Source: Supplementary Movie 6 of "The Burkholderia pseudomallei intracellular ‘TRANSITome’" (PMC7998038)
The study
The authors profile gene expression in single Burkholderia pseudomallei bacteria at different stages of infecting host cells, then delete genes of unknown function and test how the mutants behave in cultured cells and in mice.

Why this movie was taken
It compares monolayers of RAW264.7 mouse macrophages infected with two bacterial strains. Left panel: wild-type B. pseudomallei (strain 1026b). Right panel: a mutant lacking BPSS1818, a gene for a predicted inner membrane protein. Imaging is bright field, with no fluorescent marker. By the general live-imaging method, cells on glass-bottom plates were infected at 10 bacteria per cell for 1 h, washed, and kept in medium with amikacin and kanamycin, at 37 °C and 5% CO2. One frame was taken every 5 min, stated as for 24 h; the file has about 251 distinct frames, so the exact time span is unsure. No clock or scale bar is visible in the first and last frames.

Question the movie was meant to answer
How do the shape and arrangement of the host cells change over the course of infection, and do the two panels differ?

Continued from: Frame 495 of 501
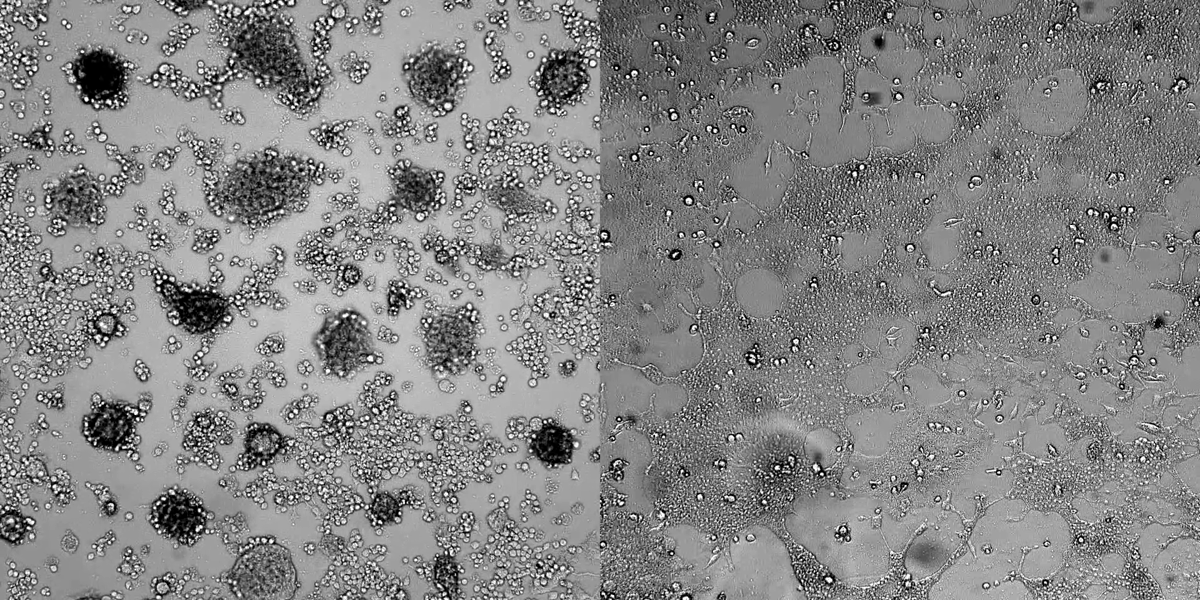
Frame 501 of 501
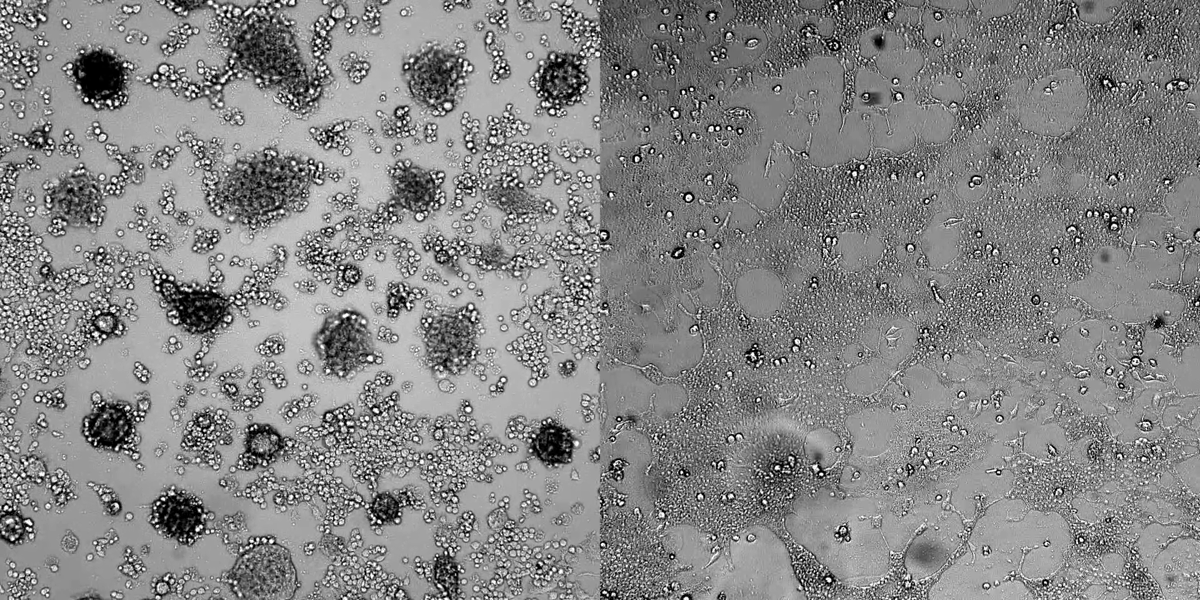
Neither infected layer changes much over these last few images, probably about 15 minutes, so contraction and rupture of the remaining giant cells are slow or paused. Among wild-type-infected macrophages, ruptured granular bodies keep their size and texture, as expected of inert remnants, and the dense top-left mass has still not swollen. The swollen top-right mass may have darkened slightly but keeps a rim, too little to call a collapse or a rupture. Many rounded single cells persist between them, so fusion there remains incomplete.

In the mutant-infected layer, the stippled sheet and its holes stay fixed while only a few loose round cells shift, consistent with a sheet that has lost contractility. A few elongated cells remain in and beside the holes. The endpoints differ, with compact, separate masses against a broad perforated sheet, but starting density could produce that as readily as losing BPSS1818.

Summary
Macrophages engulf B. pseudomallei. From other work, the bacteria escape into the cytosol, move by host actin and use a type VI secretion system to fuse host cells (PMC6335564). A few small stippled patches, probably early giant cells, are present in both layers at frame 1. At 5 min per distinct image, they and new foci grew by taking in neighbours from the first 2.7 h of imaging (frame 65). By 8 h (frame 193), several foci had merged and fusion dominated the mutant-infected layer. From 8 to 10.7 h, it consumed most of the remaining cells there, and the sheet began to perforate.

In the wild-type-infected layer, two small giant cells contracted between about 4 and 6 h, and one had apparently ruptured by 6.5 h (frame 157). The large ones balled up from about 11 to 12 h (frame 289), with later foci following individually. By 15 to 20 h (frames 361 to 467), many had swollen, lost their rims and become granular remnants, probably by membrane rupture. The mutant-infected sheet went still region by region, first in the lower corner (about frame 250) and then across the centre within about an hour (frames 307 to 331), and probably lysed in place. In macrophages infected with the related B. thailandensis, fusion at 6 to 12 h likewise preceded lysis at 12 to 16 h (PMC7082077). Bacteria and death markers are not visible here, so fusion and lysis are inferred from shape and movement.

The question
The movie answers partly. It shows clearly that host layers change from mostly separate cells (frame 1) to probable syncytia (frames 129 and 193) and then to collapse (frames 289 to 501). The panels also differ clearly. Wild-type-infected macrophages end as compact, separate masses among many rounded single cells, whereas mutant-infected ones form a broad, flat sheet with round holes, which the authors' caption calls stretched out. Fusion therefore did not visibly require BPSS1818, and the mutant's sheet was no less extensive. Whether the gene caused the difference is unresolved: the mutant-infected layer started sparser and more spindle-shaped (frame 1), only one field per strain is shown, and there is no uninfected control or complemented mutant. The wild-type field is the same recording as in Supplementary Movie 2, so it is not an independent repeat. The other mutant's layer there (BPSL0636) also forms flat patches that have not balled up, though it is at an earlier stage of fusion. The caption's extended cytoskeleton cannot be checked, because nothing labels it.

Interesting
1. Some giant cells contract, pale and swell inside a smooth rim, then turn granular; the compact ball did this between frames 289 and 443. Yet the left-of-centre mass, the first large one to contract, was still dense at frame 501. Swelling could be membrane damage admitting water before rupture, perhaps pyroptosis. I am moderately sure of the sequence, but not of its cause. Test with propidium iodide, LDH release, glycine as an osmoprotectant, and gasdermin D-deficient cells.

2. Many rounded macrophages stay unfused beside dying giant cells in the wild-type-infected layer (frame 501). They might be uninfected, fusion-resistant or already dead. I am confident that they persist, but not why. Test with fluorescent bacteria, a viability dye, and tracking from the start.

3. The mutant-infected sheet opens round holes rather than balling up, and then stops moving as a pulse of rearrangement crosses it (frames 307 to 331) while spindle cells beside it keep moving. Failure spreading through one connected cytoplasm could explain this, and early death could end contraction before the sheet can ball up. I am fairly sure of the pattern, but its mechanism and any link to BPSS1818 are guesses. Test with a membrane-permeability dye and a calcium sensor during the pulse, and with matched densities and a complemented strain.

